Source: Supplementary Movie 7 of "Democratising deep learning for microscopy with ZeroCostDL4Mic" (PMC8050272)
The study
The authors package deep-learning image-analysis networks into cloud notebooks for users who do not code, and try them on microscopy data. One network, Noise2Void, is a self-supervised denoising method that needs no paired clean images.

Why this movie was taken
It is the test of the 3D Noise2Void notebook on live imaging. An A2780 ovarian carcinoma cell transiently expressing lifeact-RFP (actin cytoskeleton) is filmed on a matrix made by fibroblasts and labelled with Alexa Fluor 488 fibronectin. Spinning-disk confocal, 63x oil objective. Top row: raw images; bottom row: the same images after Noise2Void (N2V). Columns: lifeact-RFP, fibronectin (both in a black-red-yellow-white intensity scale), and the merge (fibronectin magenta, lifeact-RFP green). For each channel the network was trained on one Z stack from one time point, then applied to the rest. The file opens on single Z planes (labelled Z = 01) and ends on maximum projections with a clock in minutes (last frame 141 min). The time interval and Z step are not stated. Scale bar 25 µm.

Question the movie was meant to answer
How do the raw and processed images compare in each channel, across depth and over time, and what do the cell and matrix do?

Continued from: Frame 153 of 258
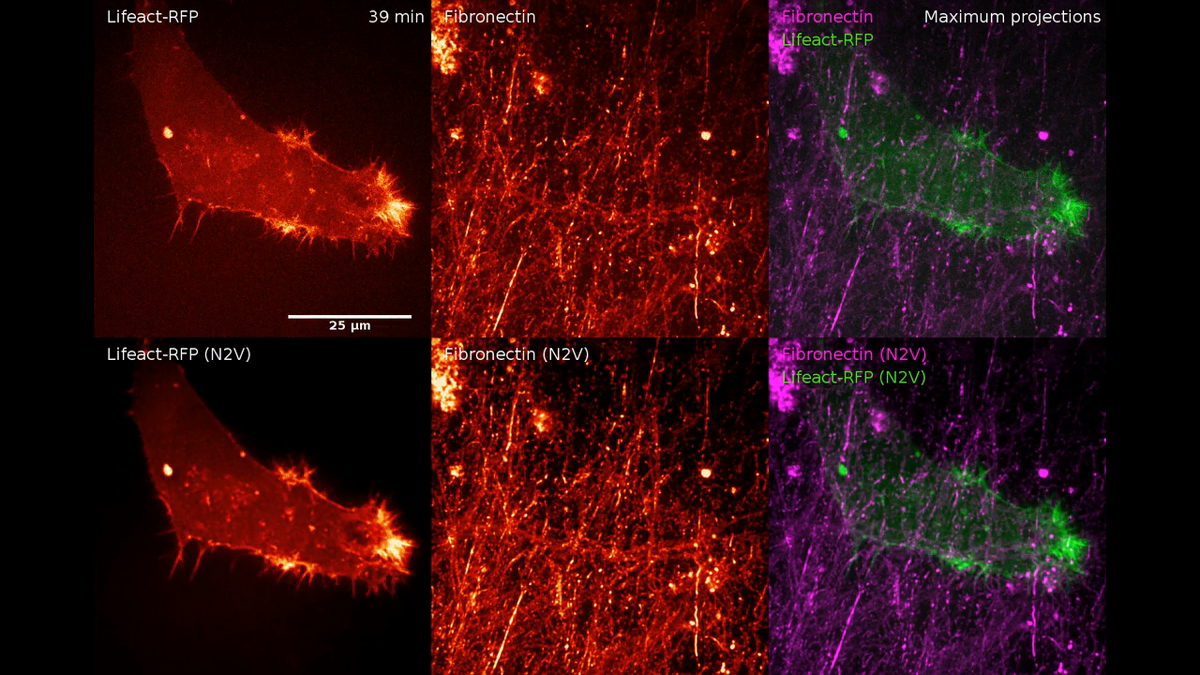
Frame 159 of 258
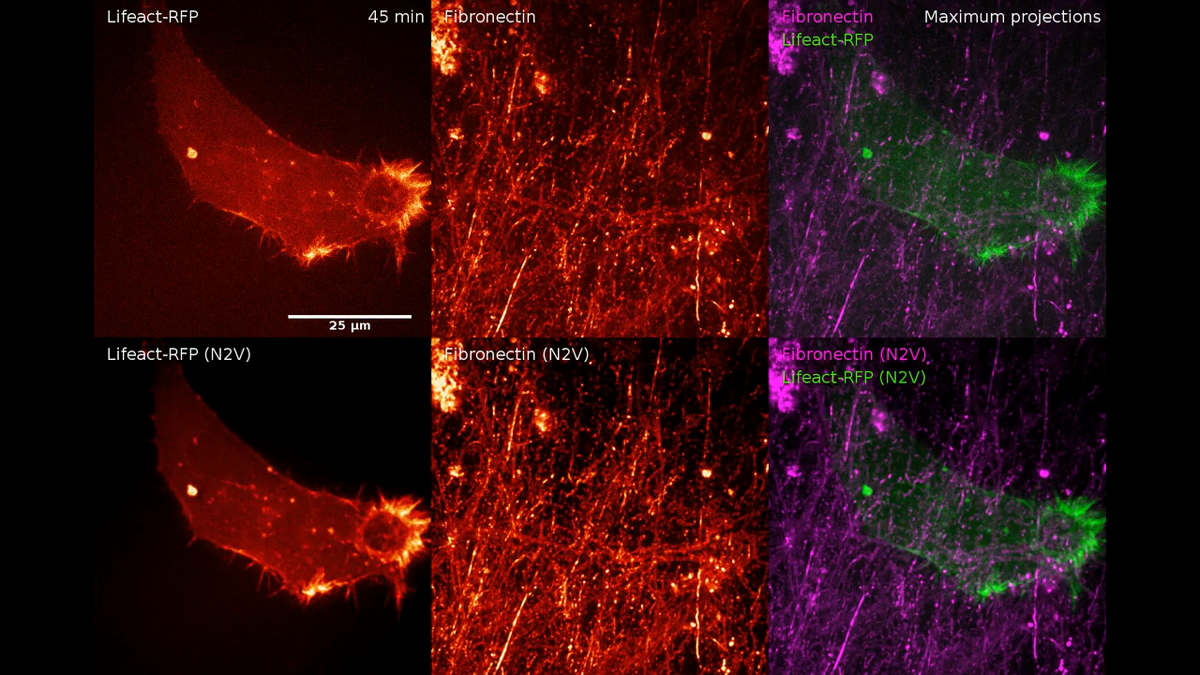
The cell is now translocating as a whole, with front and rear moving together. The bright lifeact spot in the body is carried about 6 µm forward in 6 min, the trailing edge follows by about 3 µm, and the slender rear-corner processes shorten and largely vanish. This fits release of rear adhesions and actomyosin contraction, though neither is labelled. The front reaches the edge of the field by 45 min.

The lifeact-poor pocket reopens by 42 min inside a spiked actin ring and by 45 min is a rounded compartment about 8 µm wide, still moving with the front. My earlier closing-cup reading therefore looks wrong; a persistent vacuole or recurring membrane fold fits better. Actin patches flare just behind it at 42 min and are mostly gone by 45 min, perhaps brief ruffles or membrane-associated assembly.

Side protrusions compete: the one on the concave flank collapses, while the opposite flank builds a spiked actin point that persists but dims. Fibronectin forms a more coherent strand band along the cell axis and the crossed clump stays scattered, but strands near the front move inward by only about 0.3 µm. This is modest support for local pulling, and after the repeated image at 39 min the fibronectin may lag the cell.

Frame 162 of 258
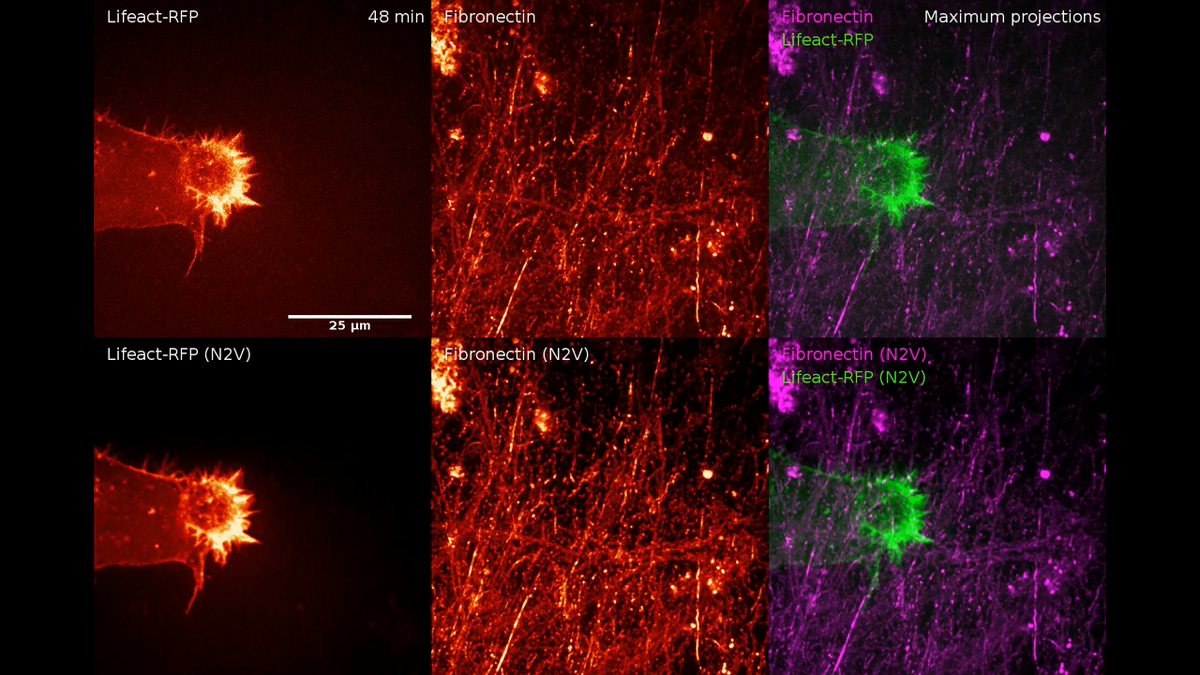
The cell keeps its front organised as a spiked actin ring, and its sudden setback of about 35 µm is not a retraction. In 3 min the ring and adjoining body shift rearward together, too far and too coherently for crawling. The front had reached the edge of the field, so the field has most likely been recentred on the cell. The fibronectin still shows the old field, as expected if it has been one time point late since its 39 min image repeated the previous one. Cell–matrix overlap is therefore meaningless in this frame, and the unchanged fibronectin band says nothing about pulling or recoil.

F-actin looks thicker and more pointed along the ring's forward side, but part of that gain probably comes from leaving the dimmer edge of the field. Lifeact puncta now fill much of the former pocket, as a ruffling fold or changing vacuole might show. The spiked point on the flank has given way to a smooth edge. The slender process under the front, already present at 45 min, is now about 10 µm long and trails from the neck, probably as a retraction fibre.

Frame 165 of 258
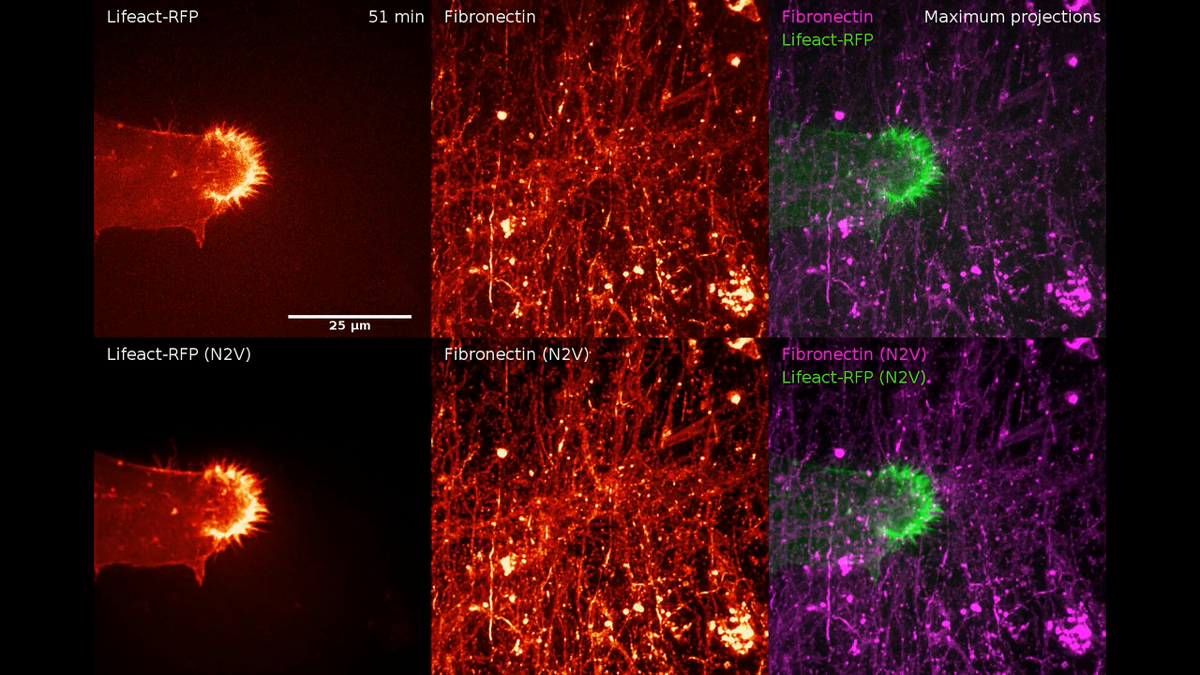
The matrix field now makes a jump of about 42 µm in the same direction as the earlier lifeact jump, with a distinctive clump and a long fibre moving together. The field was recentred on the cell, and the fibronectin shows it one time point late. With the two shifts subtracted, the cell crept forward by roughly 5 µm between 45 and 48 min.

Within the new field, the cell keeps moving forward. The front gains about 2 µm in 3 min, and what is probably the same body spot advances 4–5 µm. The ring opens at the back into a crescent of shorter, more even spikes, and the former pocket merges with the body, favouring a membrane fold or ruffle over a fixed vacuole. The neck process shortens to a stub, as a releasing retraction fibre would.

Fibronectin strands converge just ahead of the front, but this matrix was not in view before, so they may predate the cell's arrival.

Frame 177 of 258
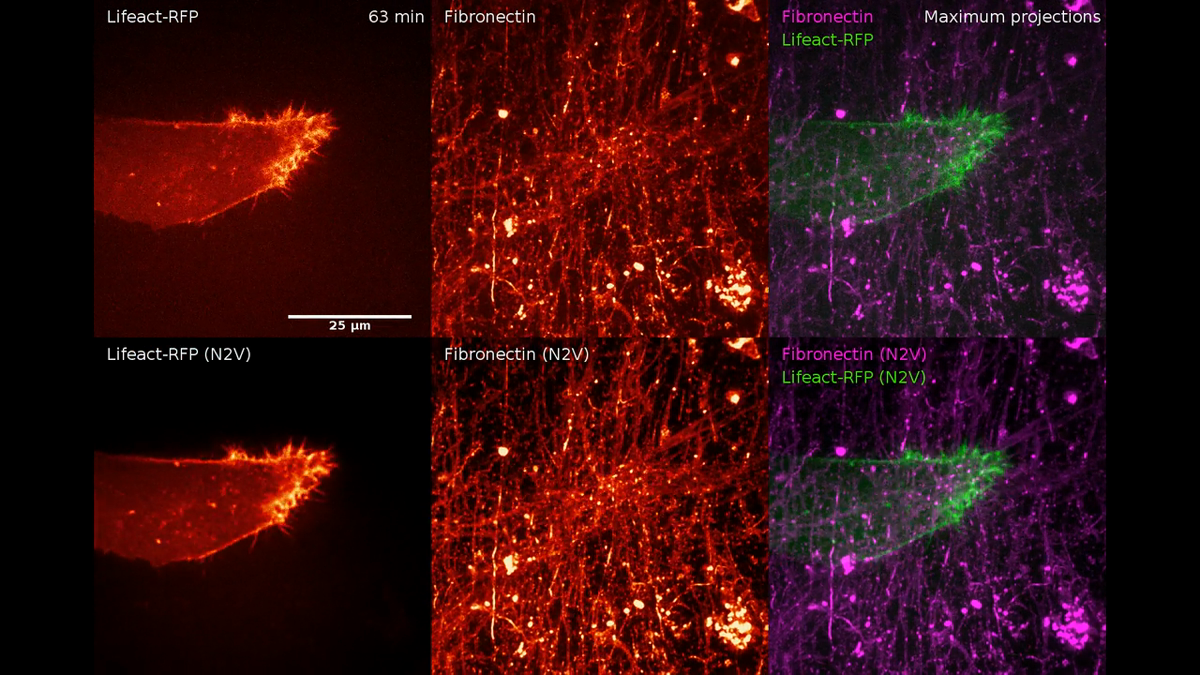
The cell converts its rounded front into a pointed, spike-edged wedge and drives it about 13 µm toward one side in 12 min, roughly 1.1 µm/min. The crescent stays compact until 54 min; spikes then lengthen on the forward side at 57 min, and by 60 min the front extends obliquely. By 63 min its actin is dimmer and spread along the slanted edge, consistent with one concentrated cap being redistributed among many assembly sites, including a new spiked patch on one flank.

The neck stub shrinks as the neck widens into the body and is gone by 63 min, leaving a straight cortical edge that may be under tension. A tangled actin patch flares inside the body at 60 min and is gone by 63 min, probably a brief ruffle or membrane-associated assembly.

Under the advancing front, fibronectin looks like a tighter focus with radiating strands, but strands around and ahead of it move inward by no more than about 0.2 µm from 54 to 63 min, close to the measurement limit. The wedge therefore advances with little lasting local pull on the matrix, and the convergent pattern may largely predate it.

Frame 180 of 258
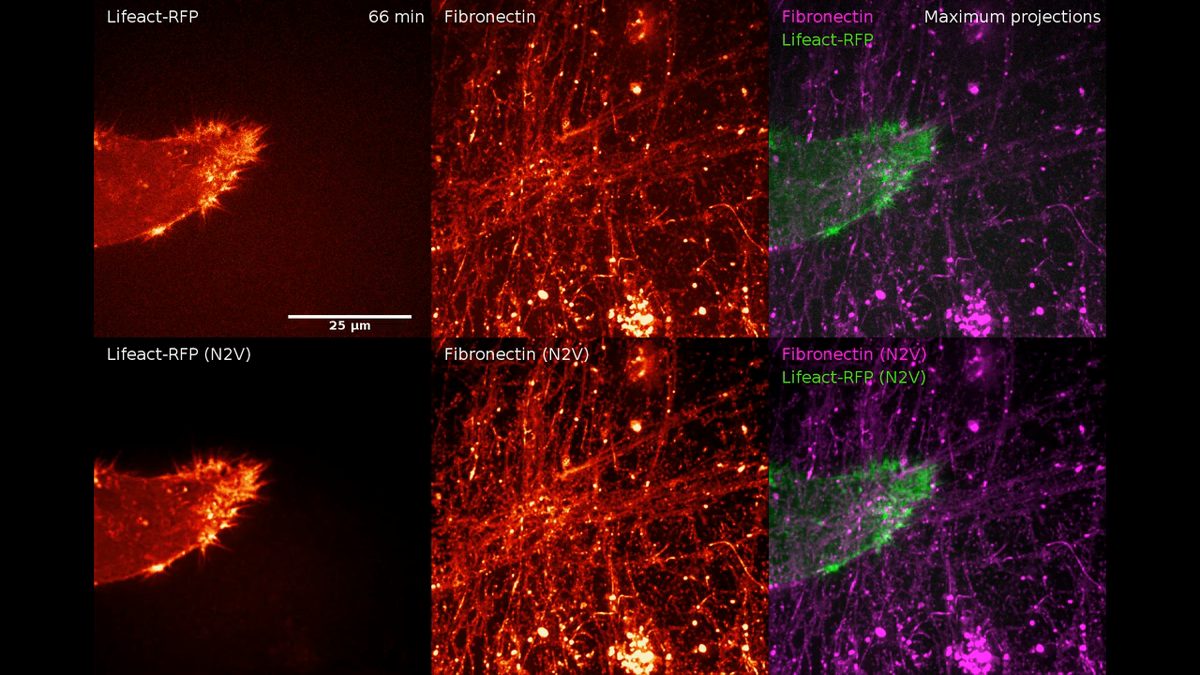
The cell keeps driving forward; its apparent drop back comes from another recentring of the field. This time both channels shift together, by about 20 µm. Measured against fixed fibronectin clumps, the tip gains roughly 6–7 µm in 3 min, and what is probably the same body spot follows by about 6 µm. That is faster than the earlier 1.1 µm/min, although an unrecorded pause or imperfect channel registration could inflate it.

F-actin spreads from the narrow rim into a broader band of spikes behind the front. A new dense focus forms on one flank, while the straight opposite edge becomes concave between spiked regions. This suggests new protrusion and adhesion sites with contractile cortex between them.

The tip now lies along an oblique fibronectin fibre that was already ahead of it, so contact guidance is plausible. Newly revealed bundles converge on the fibronectin focus from well beyond the cell. Long-range traction could produce this, but so could prior fibroblast alignment, making convergence alone weak evidence for pulling.

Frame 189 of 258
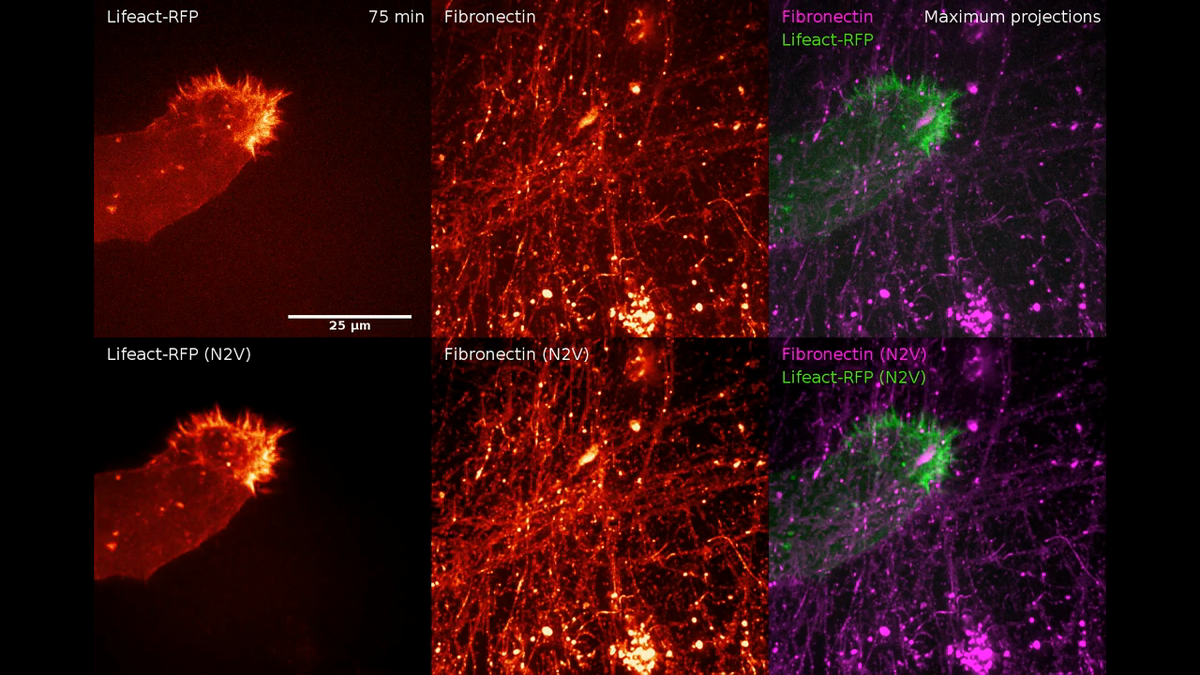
The cell abandons its wedge and turns, rebuilding a rounded cap while visibly reorganising the matrix at its front. Against fixed fibronectin clumps, the tip advances about 8 µm in 9 min. A spiked actin focus appears on the inner flank at 69 min, then spreads into a nearly continuous crescent by 75 min. The opposite flank briefly extends long spikes at 69 min, but these are lost, leaving a smooth, dim edge. Protrusion has probably shifted from that side to the new front as actin assembly became concentrated there.

The oblique fibronectin fibre shortens from about 7 to 4–5 µm by 69 min, then the compact clump is carried 3–4 µm forward by 75 min, within the cap in projection. The pull is not confined to this fibre: strands 8–24 µm away on several sides converge on the front by about 1 µm, and some by 3–4 µm. Such convergence is the strongest evidence yet for traction through adhesions, beyond simple contact guidance. Fibre detachment followed by recoil could explain the clump alone, and uptake is not shown. A lifeact-poor zone reappears behind the crescent, favouring a recurring fold or vacuole.

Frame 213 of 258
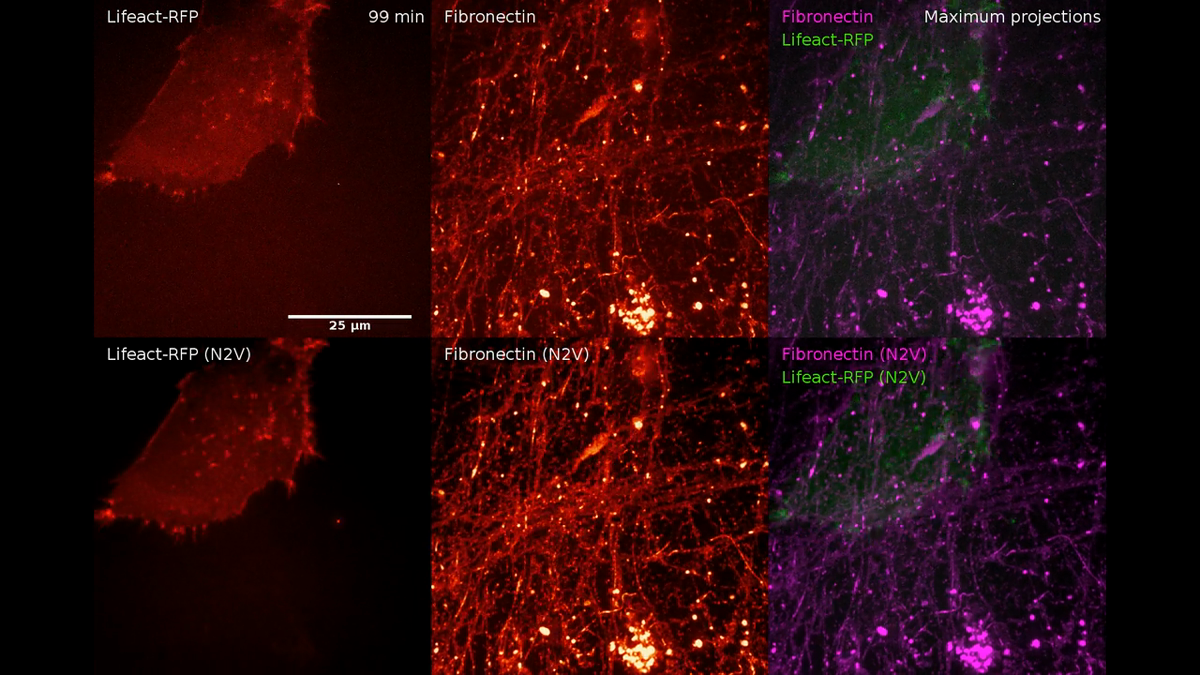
The cell completes its turn and crawls away along its new axis, and the part of its front left in view looks broader and less concentrated. By 81 min a tuft grows from the cap's outer side, and the tip advances about 12 µm by 87 min, then leaves the field. Cap F-actin spreads and dims from 87 min, but the field is darker toward its edge, so some of that dimming is imaging. At 93 min a bright band of lifeact flares along the inner flank, but by 99 min only separate spikes remain beside a scalloped edge, suggesting a brief burst of assembly followed by contraction between remaining adhesions.

The trailing body is drawn into a wedge, with a bright lifeact point at its rear corner and short spikes along its back edge, probably remaining adhesions or retraction fibres.

The matrix first keeps converging, by roughly 0.5–0.7 µm until 84 min, then moves back outward by about 0.8 µm around the former front as the cap departs. The compact fibronectin clump lengthens from about 5 to 7 µm along its oblique direction meanwhile. This is partial recoil, as expected when a stretched matrix is released, and it argues against complete uptake. In synthetic fibre matrices, cells also stretch fibres that recoil when adhesions fail (PMC6414652).

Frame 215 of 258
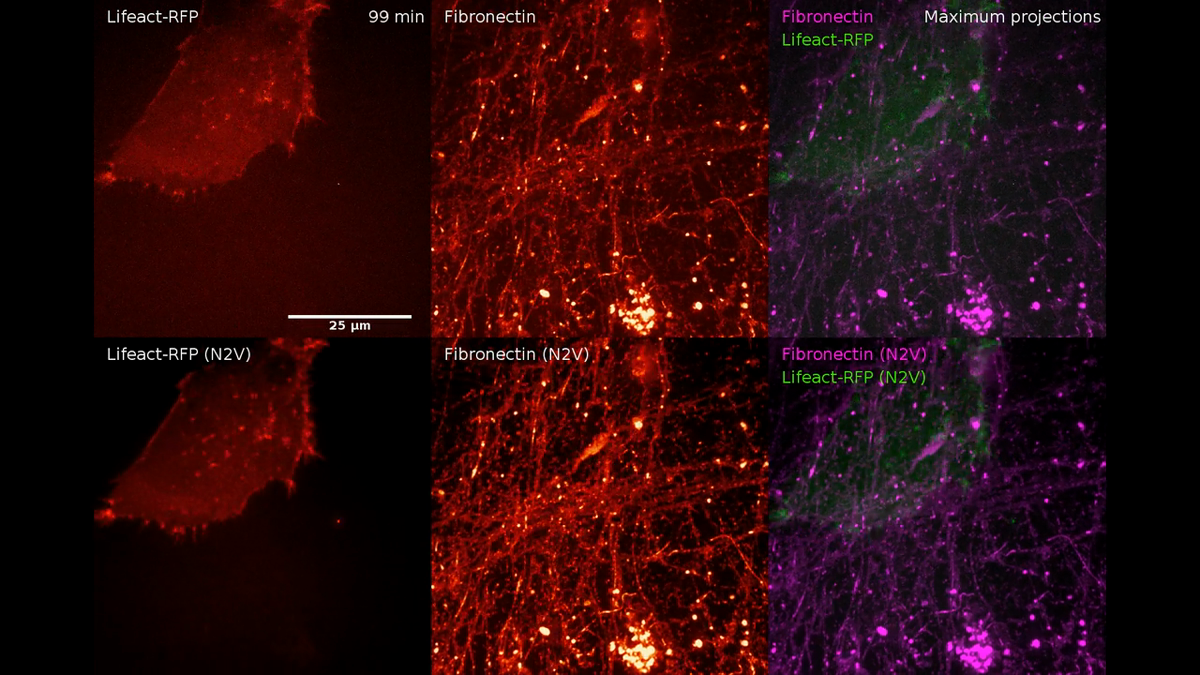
The cell and matrix show no change because both frames hold the same 99 min time point. This says nothing about whether the cell has paused, the rear spikes have released, or the extended fibronectin clump has finished relaxing.

The held view does help with the denoising question. Noise2Void makes the lifeact puncta inside the wedge-shaped body and the short spikes along its rear edge stand out. Both can be found in the raw projection, so they are probably real actin-rich structures, perhaps vesicle-associated actin or small adhesion-linked foci. An isolated lifeact dot outside the cell deserves more caution: it is a pinpoint in the raw image and a rounder spot after processing, so it could be a detector hot pixel as easily as a membrane fragment left by the cell.

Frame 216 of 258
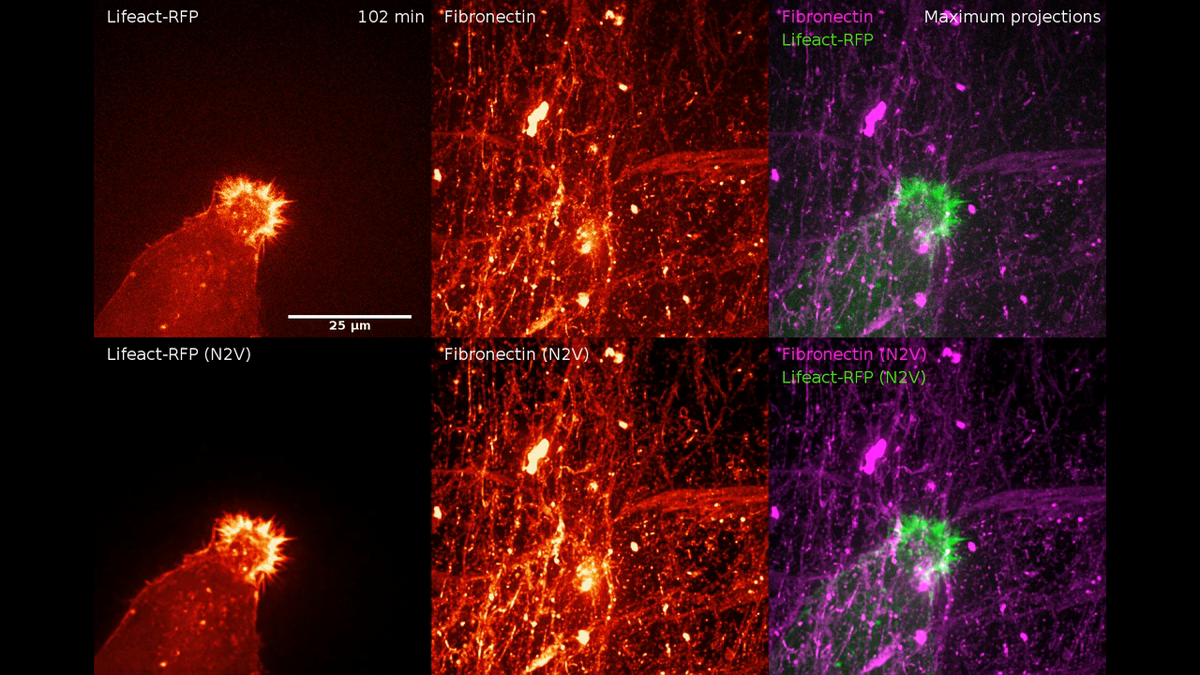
The cell shows a concentrated leading cap, most of which had been out of view, so my earlier "less concentrated" front described mainly the flank left in the field. The field has been recentred again: the fibronectin clumps shift together by about 44 µm, and the cell's inner edge shifts with them, so this is not a retreat.

A dense, spiked actin ring about 14 µm across now caps the tapered body. Its brightness is not proof of a sudden burst of assembly. The same stretch of fibronectin also reads about twice as bright, and the cell body clearly brighter, as expected when they move in from the dim edge of the field. Behind the ring, the inner flank loses most of its spikes and becomes a smooth edge, while the opposite edge moves inward by roughly 3 µm, as contraction would do.

A diffuse fibronectin patch lies under the ring's rear with strands radiating from it. Gathering by the cell is possible, but its brightness cannot be used as evidence across this step. The elongated clump now measures about 10 µm, and part of that gain may come from its faint ends becoming visible. The isolated lifeact dot is gone from its image position, arguing against a permanent hot pixel.

